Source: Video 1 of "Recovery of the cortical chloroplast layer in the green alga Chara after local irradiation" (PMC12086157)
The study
The authors use intense local light to damage a small area of the chloroplast layer in the giant internodal cells of Chara australis, then follow what happens to that area and test the role of the cytoskeleton.

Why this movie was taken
It is part of the basic description of the cells; no irradiation or inhibitor is mentioned for it. The cell has a cortex, with chloroplasts arranged in files, and a deeper endoplasm, which may also contain some chloroplasts. The caption says a neutral line is in view; it is not labelled in the frames. Left panel: chlorophyll autofluorescence of chloroplasts (red). Right panel: bright field of the same region. There is no added dye or fluorescent protein. It was probably taken on a confocal microscope. The printed clock runs from 0.0 to 11.4 s over 20 frames, about 0.6 s apart. Scale bar 100 µm.

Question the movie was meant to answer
Which contents of the cell move, if any, in what direction and how fast, and does this differ between parts of the cell?

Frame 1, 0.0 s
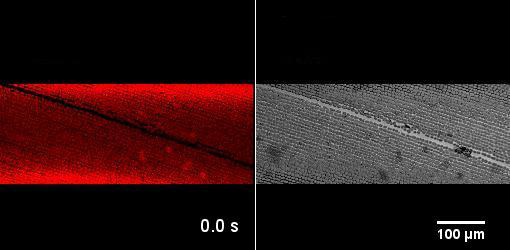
A Chara internode is one giant cell whose outer cytoplasm, the cortex, holds files of chloroplasts anchored beneath the plasma membrane. In characean cells generally, actin bundles lie along the inner face of these files, and myosin on endoplasmic organelles pulls along them, dragging the fluid endoplasm around the large central vacuole. Actin polarity is opposite on the two sides of each neutral line, so the streams there run in opposite directions, and the files and neutral lines usually wind helically along the cell.

Here the chloroplast layer looks intact: chlorophyll-bearing files are tightly packed and run roughly parallel to an oblique strip about 10 µm wide that lacks autofluorescence and transmits more light. This strip is almost certainly the neutral line. The brighter flanks probably reflect the focal plane cutting the curved cortex, not more chlorophyll. Beneath the files lie blurred fluorescent bodies, with similar dark patches in bright field, probably chloroplasts or chloroplast clusters carried in the endoplasm. A dark clump on the neutral line has no clear chlorophyll signal and remains unidentified.

One frame cannot show streaming. The test is whether the deeper bodies move while the files stay fixed, and whether direction reverses across the neutral line.

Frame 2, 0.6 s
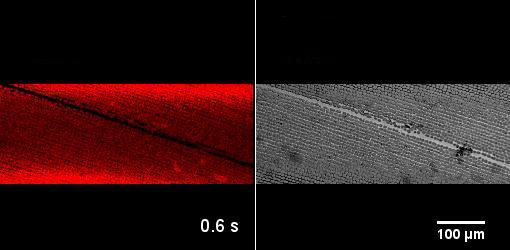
The endoplasm is streaming beneath a stationary cortex. On the side of the neutral line where most of the deep bodies lie, three blurred chlorophyll-bearing bodies keep their spacing and shift together, parallel to the files, by about 75-77 µm. That is roughly 125-130 µm/s, above the 100 µm/s that characean streaming is said to reach (PMC4958633), and matching bodies over a single interval leaves some doubt. Two larger dark bodies in bright field seem to move the same way at about half to two-thirds that speed, perhaps because they drag more or ride at a different depth.

The files and neutral line hold position, so cell drift cannot explain the motion; myosin pulling on subcortical actin probably does.

Across the line, a close pair of small bodies reappears with the same spacing about 60 µm further along in the opposite direction. This hints at reversed actin polarity but needs more frames. The clump on the neutral line turns by roughly 50° without travelling, in the sense that opposing streams on its two sides would impose.

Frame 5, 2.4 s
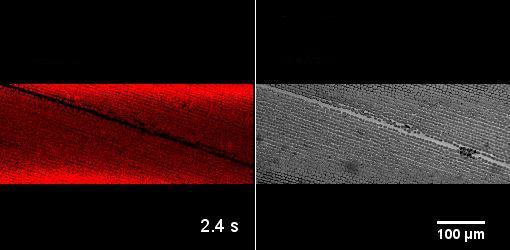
The endoplasm streams steadily in opposite directions on the two sides of the neutral line, while the cortex stays anchored. On the side with more deep bodies, a smaller body visible in both channels covers about 75-78 µm in each 0.6 s interval (near 130 µm/s), parallel to the files. A large blurred dark body advances by equal steps of about 41 µm, or 122 µm in 1.8 s (near 70 µm/s), without stopping. Its path runs about 7° off the files, so it draws closer to the neutral line. A body carried along the subcortical actin should follow the files; this one probably rides deeper, perhaps in the vacuolar sap that the streaming endoplasm drags along.

Across the line, a tight group of small bodies about 20 µm from it keeps its spacing as it moves the other way by about 60-70 µm in every interval (near 107 µm/s). The reversal is therefore well supported, as expected if actin polarity switches at the line.

The clump on the line turns by about 140° over these three intervals, always in the sense the opposing streams would impose, and shifts only about 10 µm, so shear probably rotates it with little net transport.

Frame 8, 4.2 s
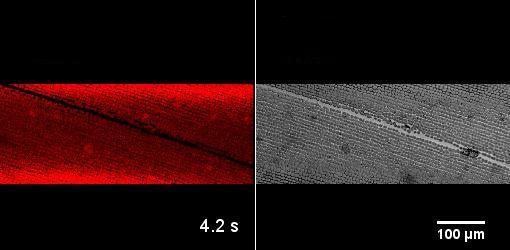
The endoplasm keeps streaming at a constant pace, and the different speeds now look like properties of different bodies rather than matching errors. On the side with more deep bodies, one chlorophyll-bearing body appears at the same place in both channels and advances about 72-75 µm in each of two consecutive intervals (near 120-125 µm/s), parallel to the files. The larger dark body nearby holds about 70 µm/s, and a fainter diffuse patch behind it makes only about 45 µm/s. Both move at a shallower angle than the files and approach the neutral line. Neither shows chlorophyll signal, so they either lack chlorophyll or lie below the confocal section. The second option would fit transport away from the actin: in characean cells the cytoplasm moves the vacuolar sap, and this motion falls off with depth (PMC4958633).

Across the neutral line, several chlorophyll-bearing bodies shift roughly 50-60 µm the opposite way over the last interval (about 80-100 µm/s), consistent with reversed actin polarity.

The clump makes about half a turn in a single sense over the three intervals, passing quickly through the position across the line, with only about 5 µm of travel, as opposing shear could produce. The cortical files stay fixed throughout.

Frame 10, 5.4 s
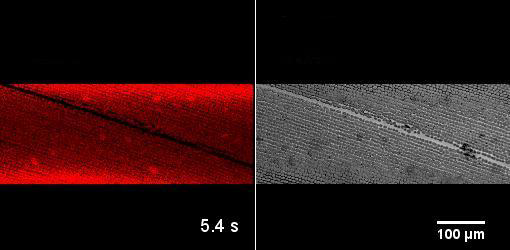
Opposing endoplasmic streams keep running at nearly constant speed, and the reversal across the neutral line is seen again in new bodies that can be followed on both sides for three frames. On the side with more deep bodies, the chlorophyll-bearing body followed before advances another 70-75 µm per interval (about 120 µm/s), and a second, nearer the line, keeps pace at about 125-130 µm/s. On the other side, one body moves the opposite way in steps of about 65 and 60 µm, and two others cover similar distances over the last interval (roughly 100-110 µm/s overall).

The body on this second side travels only about 25 µm from the line without obvious slowing, so the shear between the streams must lie within a narrow zone. This fits actin bundles driving flow almost up to a line that probably lacks them. The chloroplasts are probably carried passively by endoplasm that myosin-bound membranes pull along.

In that zone, the clump turns on by about 130° in the same sense as before, as a body spun by the shear would, and slips back only about 6 µm, while the cortical files stay fixed.

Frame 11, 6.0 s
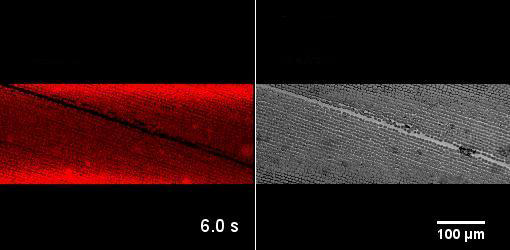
The endoplasm keeps streaming both ways, and the stream on the side with more deep bodies moves almost as one sheet. Four chlorophyll-bearing bodies there, roughly 35 to 130 µm from the neutral line, each advance about 75-80 µm (around 125-130 µm/s) and nearly keep their spacing. Speed therefore depends little on distance from the line, which suggests that myosin pulls at similar speed along many parallel actin bundles, carrying these bodies in one coherent layer. The large dark body has left the field, but the fainter diffuse patch behind it shifts only about 22-25 µm (near 40 µm/s), about a third of the pace of the chloroplasts around it. A patch this slow among fast bodies probably lies at another depth.

Across the line, a body continues the opposite way by about 60-65 µm (around 105 µm/s). A larger one, visible in both channels, appears near the edge of the field from which that stream arrives. This stream again looks slightly slower, but too few bodies can be followed to be sure.

The clump comes to lie along the line as it continues its turn in the same sense, slowly in this position, and the cortical files remain anchored.

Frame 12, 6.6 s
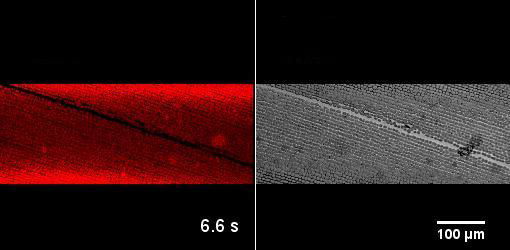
The endoplasm keeps streaming at steady speed on both sides of the neutral line. A large chlorophyll-bearing body moves about 60 µm (near 100 µm/s) parallel to the line, with its centre only about 27 µm from it. At about 25 µm across, it is either a cluster of chloroplasts or one giant chloroplast; another cell in this study has giant chloroplasts about 20 µm wide by its neutral line. A smaller body in the same stream keeps similar pace, so drag on a big body is unlikely to explain why this stream looks slower.

Across the line, three bodies each advance about 77 µm (near 130 µm/s) the opposite way. Two of them lie about as far from the line as the smaller slow body, so proximity to the line does not explain the difference. It need not be biological: line-by-line scanning exaggerates steps made with the scan and shortens steps made against it.

In bright field, the large body now lies beside the clump, making it appear to extend across the line. The clump beneath still turns on in the same sense as before and, like the cortical files, stays in place.

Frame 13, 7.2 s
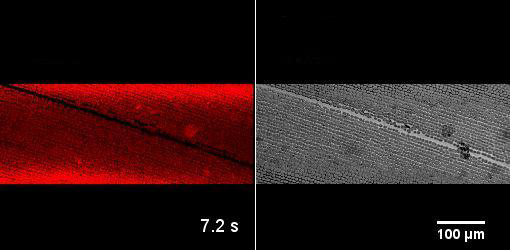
The opposing endoplasmic streams hold their speeds and keep their courses. The large chlorophyll-bearing body moves another 60 µm or so (just over 100 µm/s) and stays about 28 µm from the neutral line, while a smaller body farther from it, at roughly 40 µm, covers a similar distance. Across the line, two bodies continue the other way by about 75-78 µm each (near 125-130 µm/s). The modest difference persists for a second interval in the same bodies, so a matching error is less likely; the direction of scanning, local myosin drive or depth could each cause it, and these frames cannot separate them.

The large body has now cleared the clump in both channels, yet the clump stands across the line, tilted the other way. It has swung by about 70° through the upright position in one interval. Passing bodies therefore do not explain its turning: opposing flow probably rotates it, fastest when it stands across the line, where its ends reach furthest into the two streams. The cortical files remain anchored.

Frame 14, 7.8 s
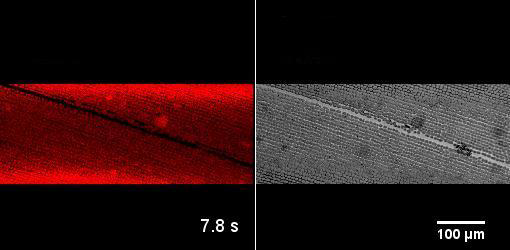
The opposing endoplasmic streams remain steady, and the large chlorophyll-bearing body has now kept nearly the same speed through three intervals. It advances about 63 µm (near 105 µm/s), still roughly 29 µm from the neutral line, and a smaller body ahead of it covers the same distance. Such rigid spacing, despite their different sizes, fits both being carried by a shared sheet of endoplasm. Across the line, a body that can be matched moves about 75 µm the other way (near 125 µm/s), so the modest apparent difference between streams persists.

A diffuse dark patch on that apparently faster side shifts only about 25 µm in bright field, as it has since it came into view. It is even slower than the dark body tracked earlier, possibly because it lies deeper and farther from the force-generating actin.

The clump swings by about 40° to lie nearly along the line, continuing in the same sense rather than swinging back, with the large body now over 100 µm away. This strengthens the case for real rotation, probably by shear, while the cortical files stay in place.

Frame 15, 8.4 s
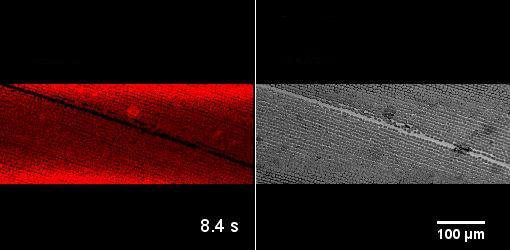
The opposing streams keep their pace, and the slow dark bodies increasingly look like a separate, slower population. The large chlorophyll-bearing body advances another 60 µm or so (just over 100 µm/s), still about 29 µm from the neutral line and by now well downstream of the clump: a fourth interval at nearly constant speed and course. A fainter body follows it about 40 µm from the line, moving roughly 63 µm. This steady motion suggests continuous myosin drive along uninterrupted actin, with no visible stalling.

Across the line, the diffuse dark patch again moves only about 25 µm (near 40 µm/s) with its stream. A similar patch on the large body's side shifts about 20 µm the same way as that body. Slow bodies therefore occur in both streams, and in both they edge toward the neutral line instead of keeping parallel to the files. Neither has a clear chlorophyll counterpart, so they probably ride deeper, possibly in the vacuolar sap dragged by the endoplasm, though focal depth is unmeasured.

The clump turns slowly, by about 30°, as it passes through alignment with the line, and the cortical files stay fixed.

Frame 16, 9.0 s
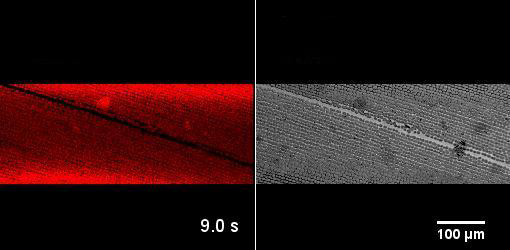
The opposing endoplasmic streams continue at the same pace, with two classes of speed in each. The large chlorophyll-bearing body moves another 64 µm (near 105 µm/s), its fifth similar step, still about 25-30 µm from the neutral line. A smaller trailing body, now clear in both channels, covers much the same distance at roughly 40 µm from the line, as expected if myosin moves this endoplasm as one layer.

The diffuse dark patch upstream in the same stream advances only about 20 µm (near 35 µm/s), and the patch across the line about 25 µm the opposite way. Both again move at a shallower angle than the files, which the fast bodies follow closely. That fits vacuolar sap pulled along by the endoplasm better than transport on the actin tracks, but depth is unmeasured.

The clump turns by about 65°, from near the line to standing across it, with no body overlapping it in this frame and the large body over 200 µm away. The turn continues the earlier sense, so it is real rotation, probably under shear. The cortical files stay anchored.

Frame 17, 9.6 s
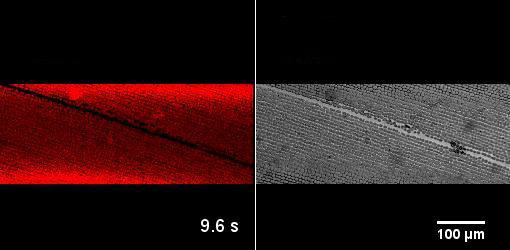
The opposing endoplasmic streams keep their speeds, and the apparent difference between them persists at matched distances from the neutral line. The large chlorophyll-bearing body and the smaller one trailing it each advance about 63 µm (near 105 µm/s), keeping their spacing exactly. Across the line, a body visible in both channels moves about 75 µm the other way (near 125 µm/s). It lies about as far from the line as the trailing body, at roughly 40 µm, so distance from the line does not explain the gap; scanning direction, local myosin drive or depth still could.

The slow dark patches each shift only 20-25 µm, in opposite directions on the two sides. Each follows its own stream at about a third of the speed, as expected if it is dragged along rather than driven directly.

The clump turns by another 70° or so, passing through the position across the line, and several dark granules become distinct in it. It is therefore probably an aggregate that shear rotates as one body. It slips about 5 µm in the direction of the large body's stream, and the cortical files stay fixed.

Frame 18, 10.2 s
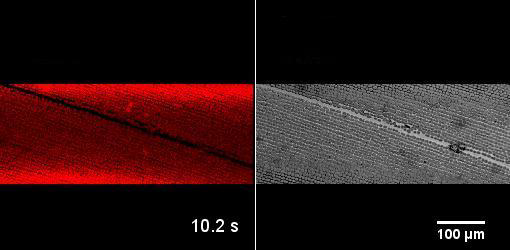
The opposing endoplasmic streams hold their speeds, and the same two bodies, now each about 40 µm from the neutral line on either side, repeat the earlier comparison. The body trailing the large one advances about 63 µm (near 105 µm/s), while its counterpart, seen in both channels, moves about 78 µm the other way (roughly 130 µm/s). The imbalance is therefore unlikely to be a matching error, but it cannot be assigned to myosin drive or depth, because scanning direction alone could produce it. The large chlorophyll-bearing body is nearly lost against the bright flank, but its position in bright field fits another step of about 60 µm.

The diffuse dark patch in that body's stream shifts only about 20 µm, still about a third of that stream's speed. Its counterpart across the line moves about 25 µm the other way, although a faster body partly overlaps it.

The clump turns through alignment with the line, by about 40°, and its granules look closer together in this orientation. It hardly travels, as expected for an aggregate turned by opposing flow. The cortical files stay fixed.

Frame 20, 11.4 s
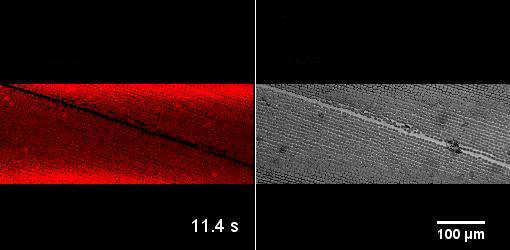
The opposing endoplasmic streams run undiminished to the end of the movie. On the side of more frequent deep bodies, one chlorophyll-bearing body advances about 75 µm in each interval (near 125 µm/s). Another, seen in both channels, covers the same distance only about 20 µm from the neutral line, so myosin-driven flow reaches close to full speed there and the shear zone must be narrow. In the opposite stream, the body trailing the large one moves another 61-63 µm before fading into the bright flank, while the slow diffuse patch drifts at only about 33 µm/s.

The clump turns by about 50° and then 80°, in the same sense as in every earlier interval, the sense the opposing streams would impose. It has thus been tumbling at about 90° per second, roughly one turn every 4 s, turning slowest when it lies along the line and fastest when it stands across it. An elongated body freely spun by shear behaves this way, so a fixed tether is unlikely. It also keeps slipping a few micrometres in the direction of the nearer slow patch's stream. The cortical files never move: only the contents beneath them stream.

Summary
This Chara internode keeps a fixed outer cortex around contents in constant motion. From 0.0 to 11.4 s, the chloroplast files and neutral line never shifted, while chlorophyll-bearing bodies beneath them streamed parallel to the files. From the first seconds, bodies followed through several frames moved in opposite directions on the two sides of the neutral line. One stream ran at an apparent 120-130 µm/s and the other at about 105 µm/s, where a large chlorophyll-bearing body (a chloroplast cluster or one giant chloroplast) kept nearly constant speed from about 6.6 to 10.2 s. Neither stream visibly stalled. Diffuse dark bodies without chlorophyll signal moved more slowly, at about 70 µm/s (to about 4.2 s), 40 µm/s (from 3.0 s) and 34 µm/s on the other side (from 7.8 s), and at an angle to the files. A clump on the neutral line tumbled continuously in one sense, about one turn every 4 s.

In characean cells generally, myosin-bearing organelles run along actin bundles beneath the anchored files, entraining the endoplasm, and actin polarity reverses across the neutral line. This movie fits that mechanism but does not show actin or myosin. In another movie of the same study, cytochalasin D stops streaming reversibly, as an actin-based drive requires.

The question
The movie answers it clearly for direction and for which layer moves, and partly for speed. Endoplasmic bodies, including some that contain chlorophyll, move; cortical chloroplasts do not (compare any frames, such as 0.0 and 11.4 s). Direction reverses across the neutral line: from 0.6 to 3.0 s a small group runs one way within about 20 µm of the line, and from 1.2 to 4.2 s a body about 30 µm from it on the other side runs the opposite way. The large body passes from beside the clump to far downstream of it between 6.6 and 9.0 s, at just over 100 µm/s. Within each stream, the fast bodies' speed hardly depends on distance from the line. Speeds are approximate because these bodies jump 60-80 µm between frames. They are high for Chara, where about 70 µm/s is usual (PMC8872768) and 100 µm/s can be reached (PMC4958633).

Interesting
Unequal streams: the roughly 20% difference recurs in bodies equally far from the line, but my confidence that it is biological is low. The streams run with and against the likely slow scan axis. If the imaged strip was scanned in the faster stream's direction over nearly the whole 0.6 s, both would run at about 115 µm/s and the gap would vanish. Reversing the scan or rotating the cell would test this.

Slow bodies: they probably ride in vacuolar sap. In characean cells the streaming cytoplasm moves the sap, and this motion drops off with depth (PMC4958633). Their paths support this: fast bodies keep within about 1-2° of the neutral line's direction, whereas slow ones run 5-9° off it and approach the line from both sides, so they are not following the actin tracks. I am sure they are slower and differently directed, but depth is unmeasured. Fast imaging at several depths with a vacuolar dye would help.

The clump: opposing flow probably spins it. It turned in the same sense in all 19 intervals, by about 30-85° each, slowest along the line and fastest across it, as an elongated body does in shear. A velocity difference near 230 µm/s across about 60 µm would give this rate, matching full-speed flow about 20 µm from the line. It drifts about 17 µm with the faster stream until 3.6 s, then about 38 µm the other way by 11.4 s, so firm tethering is unlikely; a slight shift across the line could reverse the drift. Its identity is unknown. Faster imaging, then stopping streaming with cytochalasin, would test whether turning and drift need flow.

